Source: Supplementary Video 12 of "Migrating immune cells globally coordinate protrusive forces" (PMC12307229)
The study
The authors film mature mouse dendritic cells, grown from immortalised blood progenitors, migrating towards the chemokine CCL19 in confined spaces, and ask how actin is distributed across the cell and what the Cdc42 exchange factor DOCK8 does.

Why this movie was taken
It follows actin at the cell edge and in the cell centre over time. It has four parts, separated by title cards. (1) A LifeAct-eGFP (F-actin reporter) cell in a PDMS pillar maze (surfaces 6 µm apart, pillars 10 µm apart): left, the cell; right, measured regions: retracting lamellipodium (red), central actin pool (light blue), background (dark blue). (2) Wild-type (top) and Dock8−/− (bottom) LifeAct-eGFP cells under stiff (1%) agarose; actin black, nucleus (Hoechst) blue. (3) An actin-eGFP cell (top) and segmentation (bottom): protrusion areas blue, central actin pool red. (4) A LifeAct-eGFP cell (top) and segmentation (bottom): cell area black, central actin pool red. In part 4 actin is shown inverted (darker means more signal). Methods give one image per 30 s for these assays; part 4 has a printed clock in minutes and a 15 µm scale bar.

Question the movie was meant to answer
How does actin at the cell edge and in the cell centre vary over time as cells move and change shape, and do cells without DOCK8 differ from wild type?

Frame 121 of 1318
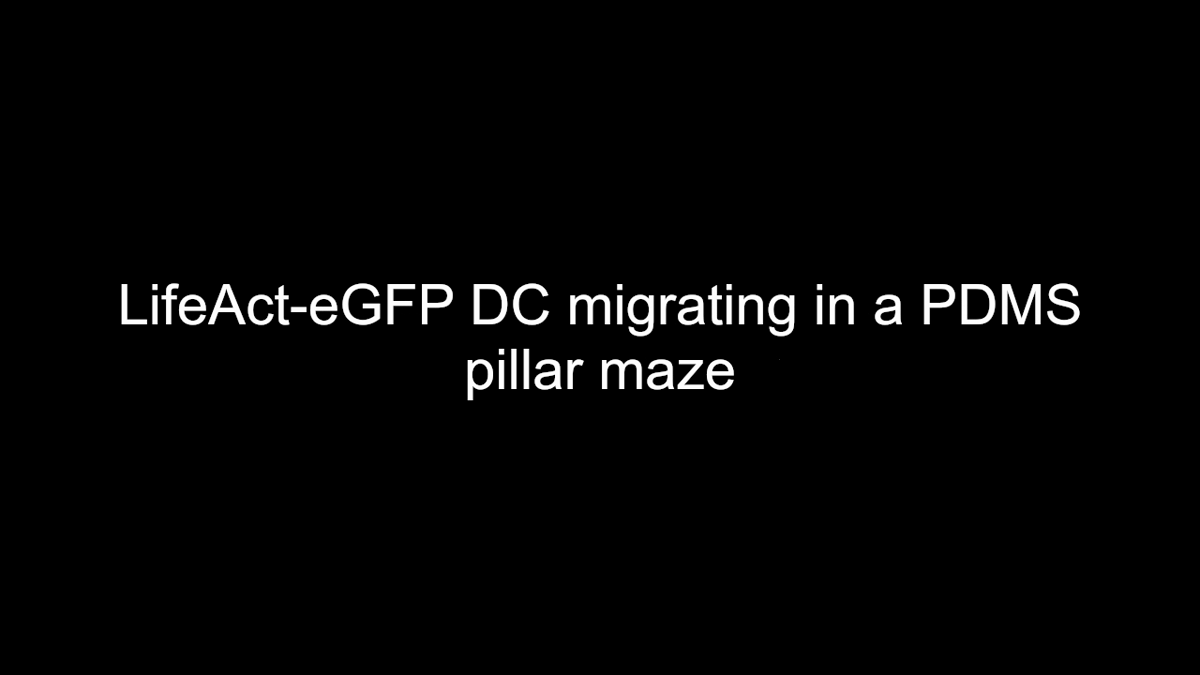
The system is a mature dendritic cell, the immune cell that carries antigen to lymph nodes by following CCR7 ligands such as CCL19. In other work, these cells move through tight spaces with little need for adhesion: Arp2/3-driven branched actin pushes out lamellipodia that explore possible paths, myosin II contracts the rear and withdraws losing protrusions, and the nucleus, the bulkiest organelle, must be squeezed through. Dendritic cells under compression are also known to build actin in the cell body, which may push outward against the load. DOCK8 loads Cdc42 with GTP, which can activate WASp and so Arp2/3; leukocytes lacking DOCK8 are known to become entangled and break apart in confinement.

The pillar maze gives one cell several routes at once, so it must extend competing lamellipodia and retract some. LifeAct-eGFP reports where F-actin accumulates, and the experiment asks whether edge and central actin vary together or inversely, as they might if they share limited actin or nucleators, and later whether DOCK8 sets that balance.

No cell is visible yet: this title card only announces a LifeAct-eGFP dendritic cell in the maze, so its polarity, protrusions and central actin pool remain unknown.

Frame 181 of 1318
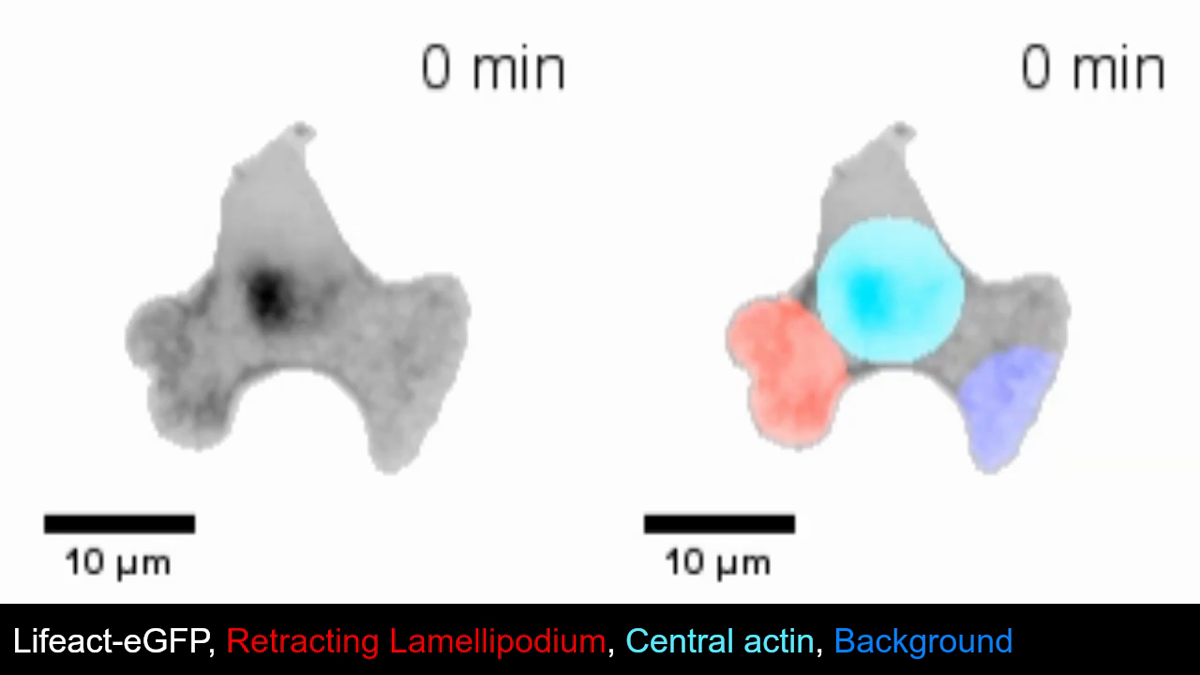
The dendritic cell is sampling several paths at once. It extends three arms from one body, and its smooth concave margin between the two broader arms probably follows the wall of a pillar. F-actin (darker means more LifeAct here) is concentrated in a compact focus about 3 µm across in the cell body, so a strong central pool coexists with the protrusions from the start. Cell thickness or reporter in the cytosol could add to that signal, but the focus is much smaller than the body, which favours a real local actin assembly, perhaps Arp2/3-built and pushing against the confining surfaces.

The lobed arm marked as the retracting lamellipodium holds patchy, moderate F-actin, probably branched networks. The opposite arm, with more even, weaker signal, serves as the within-cell reference. The third arm tapers to a small knob and is actin-poor, possibly a trailing end. At 0 min no retraction or exchange between pools can yet be judged.

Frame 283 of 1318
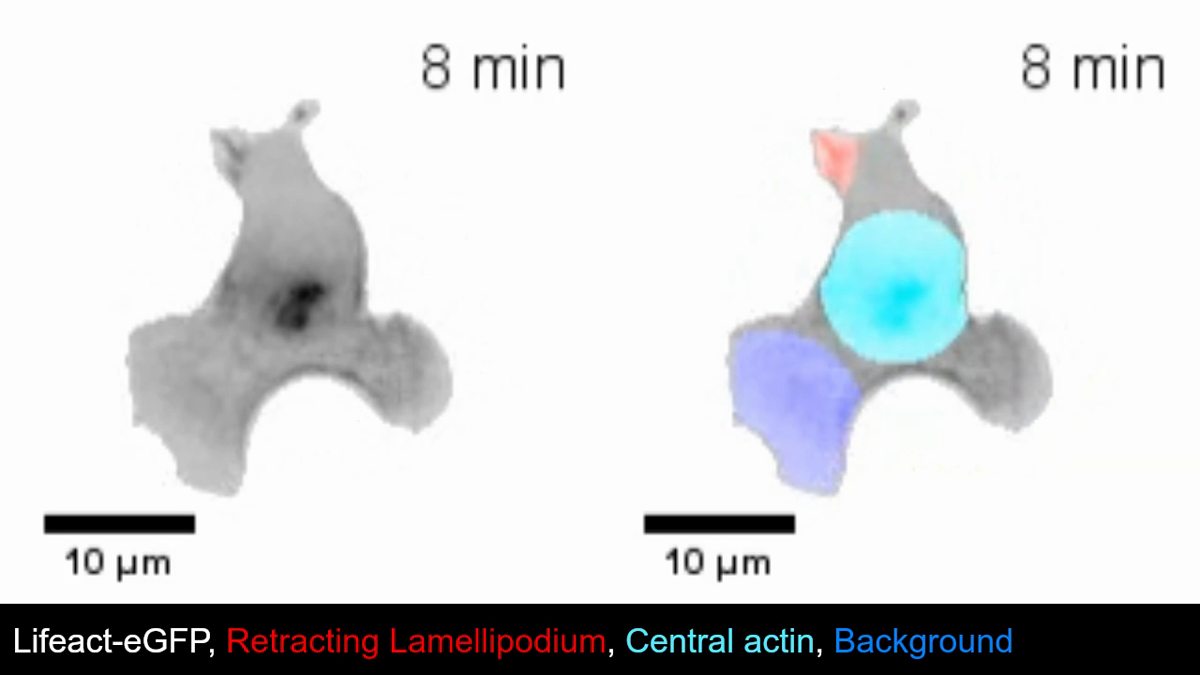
The cell resolves its choice of path: it withdraws one lamellipodium and advances with the opposite arm, while F-actin shifts between edge and centre. In the first 2 min the losing arm builds dense F-actin clumps as the central focus splits and fades. The arm is not yet lost: around 3 min it re-spreads into a rounded, pale lobe, its clumps thin out, and the centre recovers a little. It then crumples for good and is at its darkest at about 5 min, while the central pool is weak and diffuse. By 7 min the arm has shrunk to a remnant and central actin is strong again, compacting by 8 min just behind two arms that straddle what is probably the next pillar.

The inverse timing therefore shows twice in one retraction, which fits pools sharing limited actin or nucleators, as branched and linear networks do in other systems (PMC6586355). The collapsing arm's filaments are perhaps recycled to the centre. Myosin compaction could also darken the shrinking arm, but would not by itself explain the central fading. The advancing arm stays evenly pale and the cell's mean LifeAct signal stays steady within about 2%, arguing for redistribution over a cell-wide change. The tapered end trails throughout the advance, supporting its reading as the rear. This is one cell, so the coupling remains a correlation.

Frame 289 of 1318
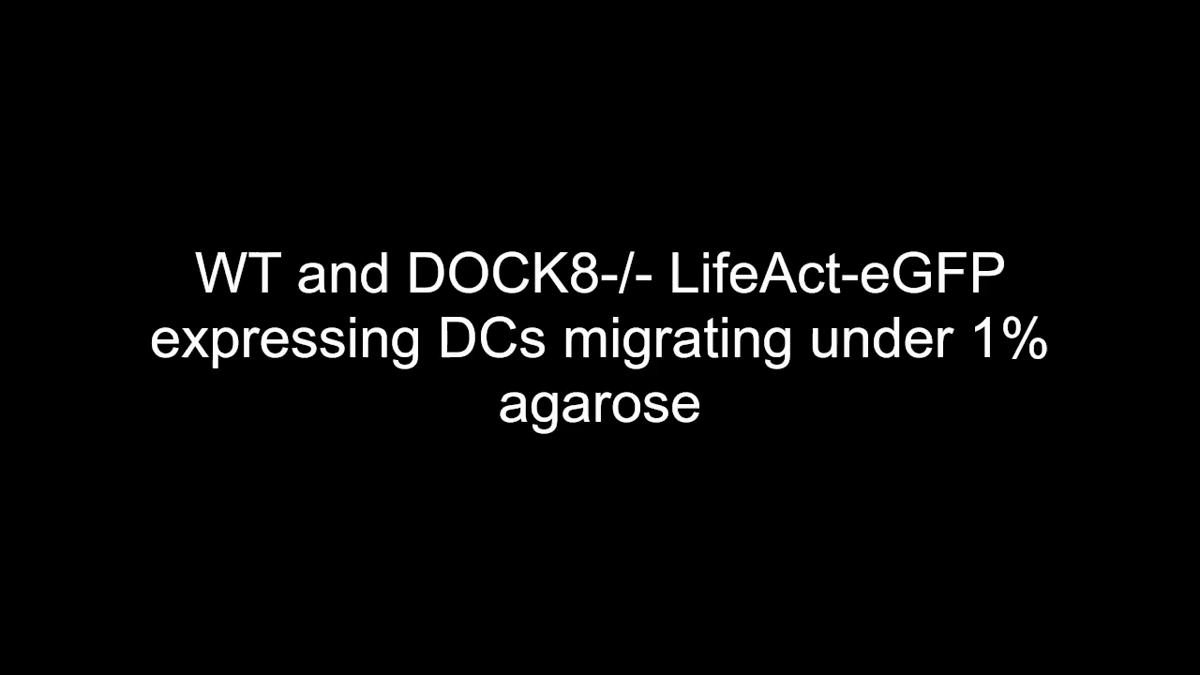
The experiment now turns from a cell choosing between paths to cells under load, and to whether DOCK8 is needed for the central actin pool. The pillar maze fixed the cell's height at 6 µm. Under 1% agarose, a dendritic cell must instead lift a stiff gel off the surface to make room for its body and nucleus.

If the central pool pushes against that load and depends on DOCK8 activating Cdc42, and through it probably WASp and Arp2/3, Dock8−/− cells should have a weaker central pool. If the pools also compete, the mutants should carry relatively more F-actin at the edge. Unchanged central actin would instead point to another nucleation route.

This title card shows no cells, so neither prediction is tested yet, and the maze cell's cycle ends with its central actin restored.

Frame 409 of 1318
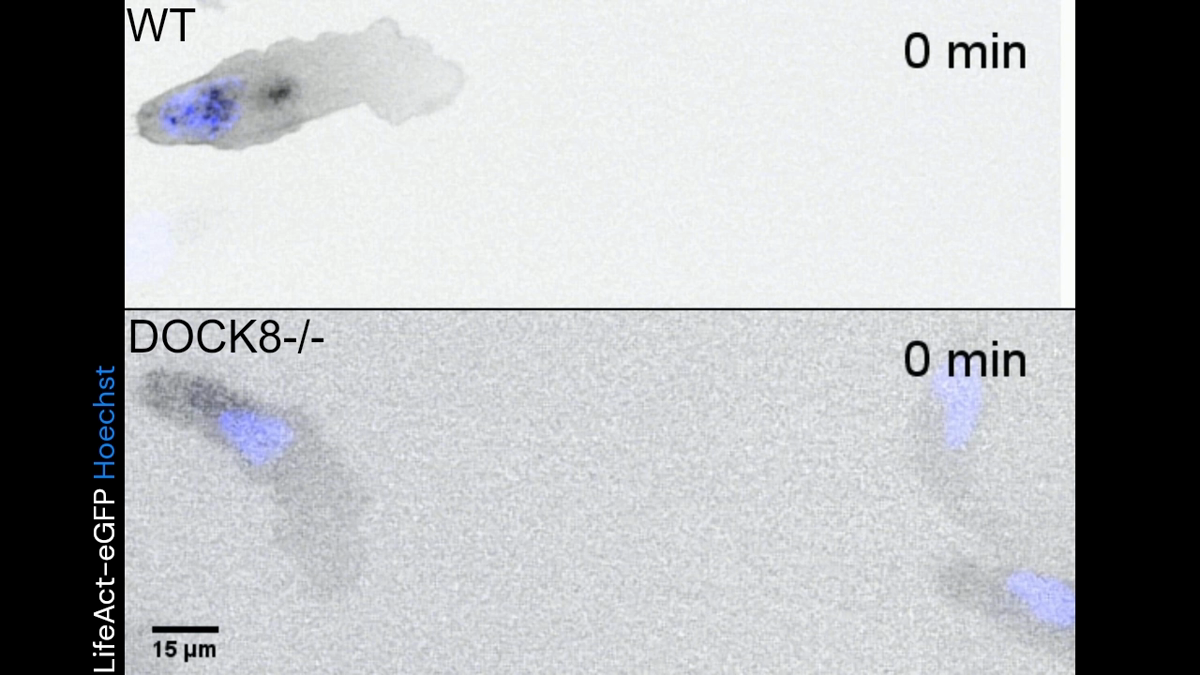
The wild-type dendritic cell under stiff agarose has built a compact central actin pool just ahead of its nucleus, where pushing on the gel could open space before this bulky organelle passes. The cell is polarised, with a broad, ruffled but actin-pale lamellipodium at one end and the nucleus near the other. Its LifeAct focus is several µm across, and smaller F-actin puncta overlie the nucleus, so central assembly also occurs outside the pillar maze.

The main Dock8−/− cell is elongated and bent, with no comparable focus near its nucleus. Its F-actin is instead enriched across one end, while the other stays faint. This fits DOCK8 supporting central assembly through Cdc42, but the mutant's signal is weaker and noisier, so a faint pool could be missed. Whether the enriched end is front or rear is unclear at 0 min, so extra leading-edge actin cannot yet be claimed. Nor do these snapshots show pushing or movement.

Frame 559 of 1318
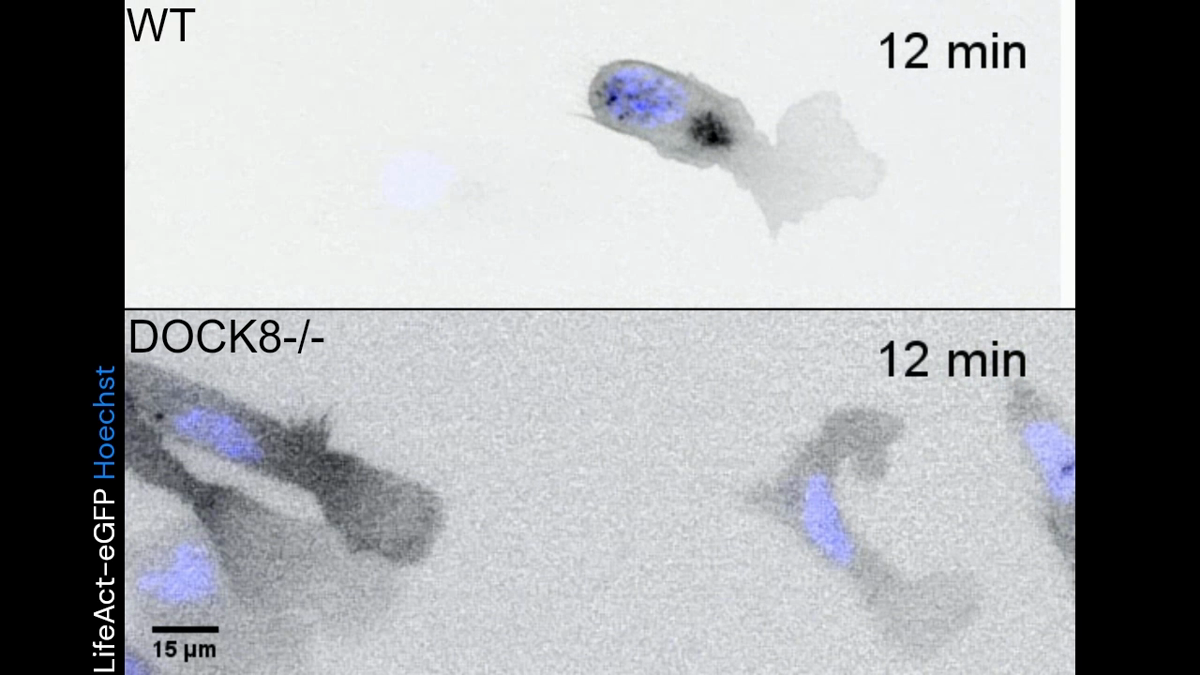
The wild-type dendritic cell keeps its central actin pool as it travels. The pool darkens and more than doubles in area within the first minute, then enlarges gradually until about 6 min. It stays just ahead of the nucleus for about 100 µm (roughly 8 µm/min), while the pale lamellipodium repeatedly forks and reforms. Such persistence fits a maintained structure that opens space for the nucleus, though no gel deformation is visible.

The first Dock8−/− cell moves faster (roughly 10 µm/min) without a comparable pool, so the focus is not required for locomotion here. Its actin-rich end trails, making it the rear and removing that cell as evidence for extra leading-edge actin. By 12 min, it has two long arms, and its nucleus between them has been drawn out from about 15 by 12 µm to about 22 by 9 µm.

A better-labelled mutant cell spreads F-actin through a forked lamellipodium. One lobe then advances while the other probably collapses into a spiky remnant. Only a tiny punctum lies near its nucleus, so weak labelling alone is a poorer explanation for the missing pool. Actin shifting from centre to edge is plausible, but panel intensities cannot be compared directly.

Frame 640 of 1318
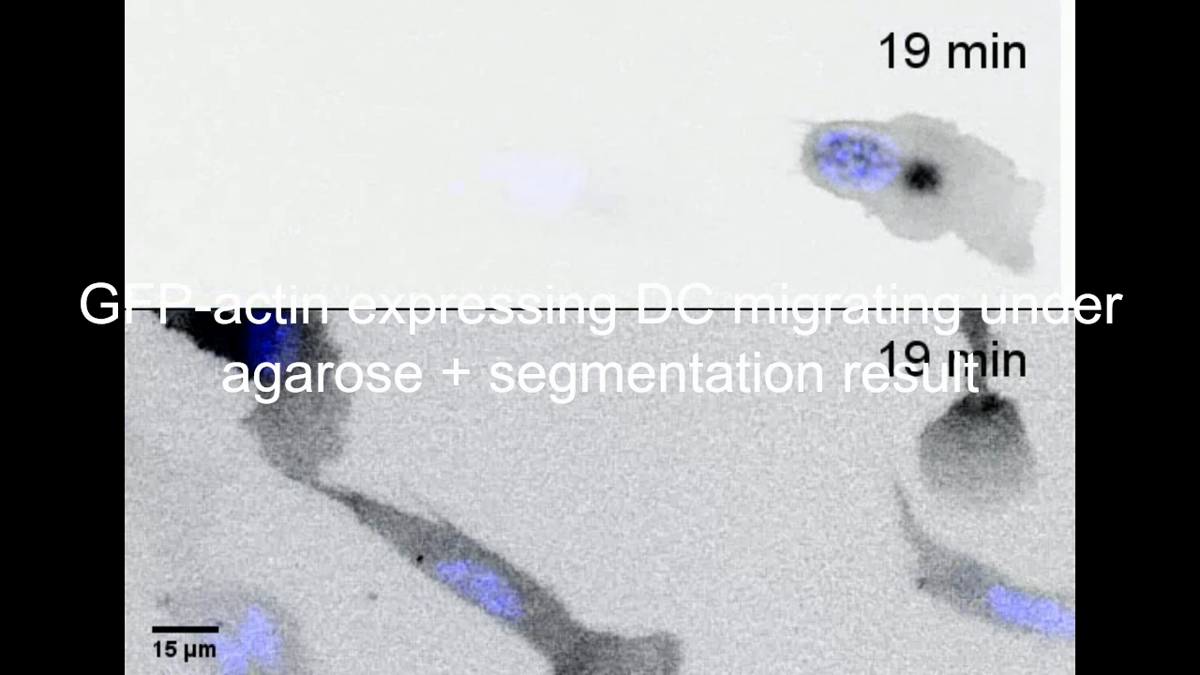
The wild-type dendritic cell still carries its compact central pool just ahead of the nucleus through another 50 µm or so, while its pale lamellipodium narrows, forks and broadens again. The pool therefore persists despite changing edge shape, rather than alternating with it as in the maze cell.

The well-labelled Dock8−/− cell covers about 70 µm with its nucleus elongated and a long tail trailing. Its tiny punctum stays behind the nucleus, so it is no counterpart of the wild-type focus. F-actin briefly thickens at the lamellipodium's base around 13 to 14 min, perhaps from contraction or local thickness. The paler two-armed mutant withdraws its upper arm into a tail without visibly fragmenting.

Late-arriving mutants complicate the simple contrast: one is nearly black around its nucleus, another has a dense band behind its fan. High expression, rounding or real central F-actin could explain this, so the loss may not be absolute.

Next, GFP-actin will report total actin, monomer included.

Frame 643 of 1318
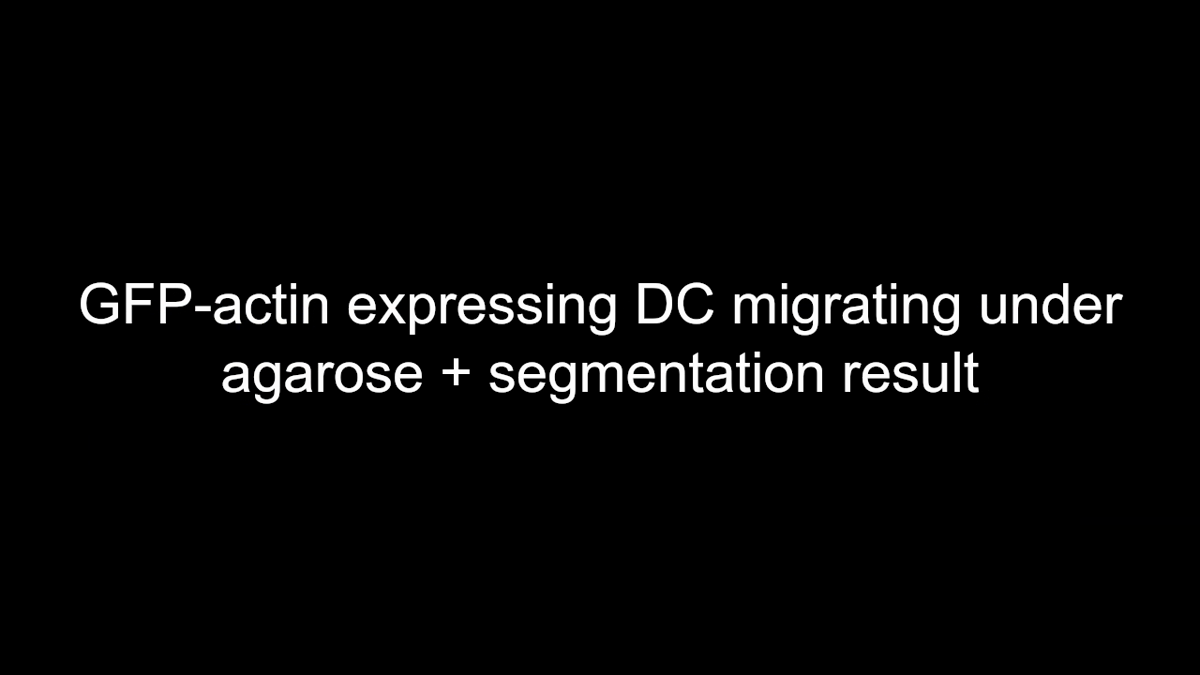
The question now moves from whether dendritic cells need DOCK8 for the central pool to how one cell divides its actin between edge and centre over time. The title card shows no cell, so nothing new can be judged about the wild-type or mutant cells.

The change of reporter matters. LifeAct binds existing filaments and can miss some of them, whereas GFP-actin is built into filaments alongside the cell's own actin. In other work, formins incorporate tagged actin poorly, so Arp2/3-built networks should label relatively well. A focus seen with GFP-actin too would make a LifeAct binding artefact unlikely, although cell thickness and free monomer could still add signal.

The segmentation will separate protrusions from the central pool. If they compete, the centre should shrink as protrusions grow and recover as they withdraw, as in the maze cell. A steady pool under changing protrusions would instead match the wild-type cell under stiff agarose.

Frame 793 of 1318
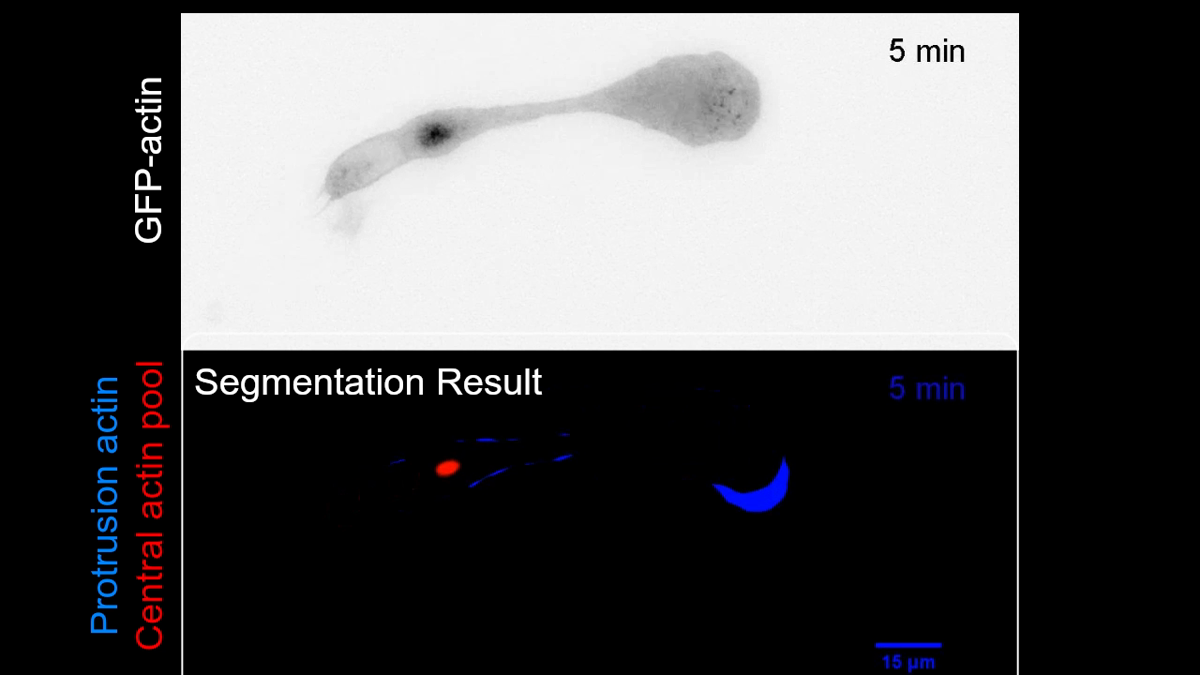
The dendritic cell again carries a compact central pool, now seen with GFP-actin, so the pool is unlikely to be a LifeAct binding artefact. It sits just ahead of a pale oval that is probably the actin-excluding nucleus (no DNA dye here), and the pale front carries only fine puncta. The signal falls off sharply into the body on either side, making free monomer or thickness alone a poor explanation.

Between 1 and 5 min the leading lobe advances about 40 µm while the pool and rear move about 20 µm. The cell therefore stretches to roughly 100 µm and thins into a neck, as though the loaded nuclear region lags a freer front. The segmented pool shrinks throughout this advance, to about a third of its 1 min area, while the front lobe grows by only about a tenth and its newest gain shifts toward one flank. That could reflect actin committed to extension, but the pool's brightest signal falls much less than its segmented area, and the movie cannot trace subunits from one pool to the other. The segmented crescent appears to mark newly gained area, so it need not measure edge actin.

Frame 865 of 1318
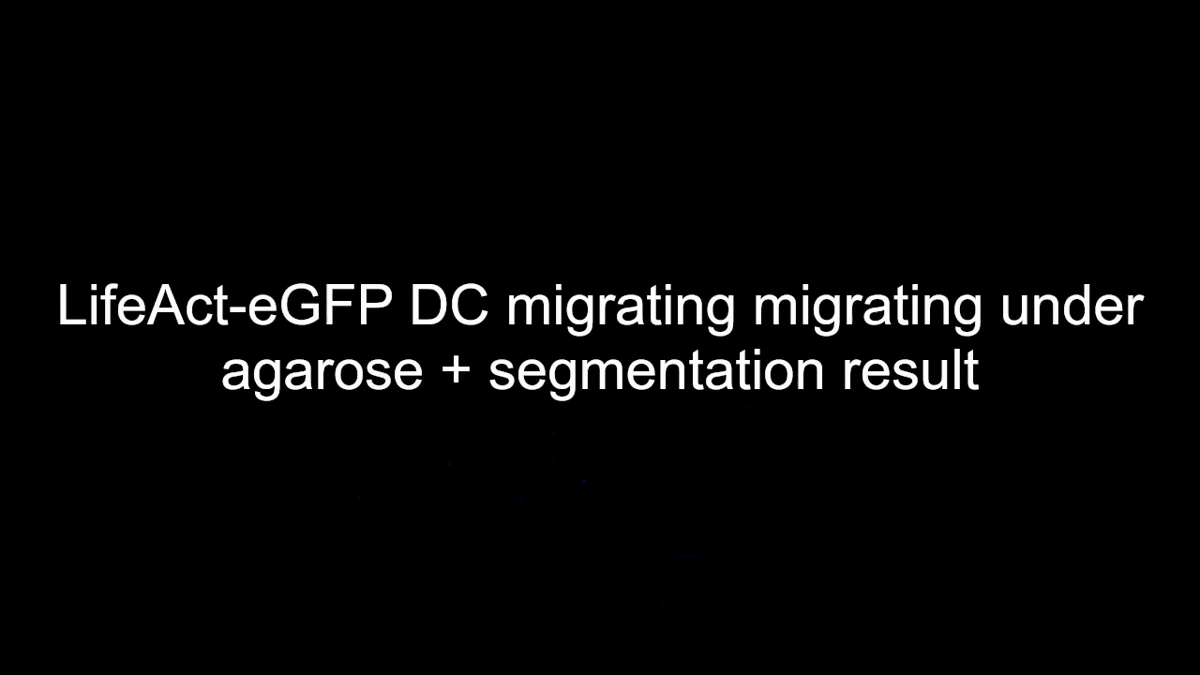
The dendritic cell abandons one front and builds another, and its central actin pool follows the opposite rhythm. The pool is at its smallest and faintest at 6 to 7 min, when the front is largest and begins to veer sideways, and a small side protrusion buds from the neck beside the pool before withdrawing by about 8 min. The pool then stretches along the neck and darkens as the front collapses to a ragged, crumpled strip, and by 9 min it is several times larger in the segmentation. The lamellipodium loses about 40% of its area by 10 to 11 min, while a new arm buds from it at a steep angle and leaves probable retraction fibres at the bend. As this arm fans into a broad lamellipodium by 13 to 15 min, the pool becomes smaller and more compact but persists just ahead of the probable nucleus.

This supports competition for shared actin or nucleators in a second cell, although contraction pulling cytoplasm and actin inward could contribute. The front's mean GFP-actin changes little as it shrinks, so it loses actin with area, unlike the maze cell's darkening arm. The pool therefore persists but is tunable. The segmented crescents fall where the cell expands within the next minute, so they follow area gain rather than edge-actin content; they are largest at 8 to 9 min, when the new lobe swings out and the pool is also large.

The title card now returns to LifeAct; its segmentation will compare the pool with total cell area.

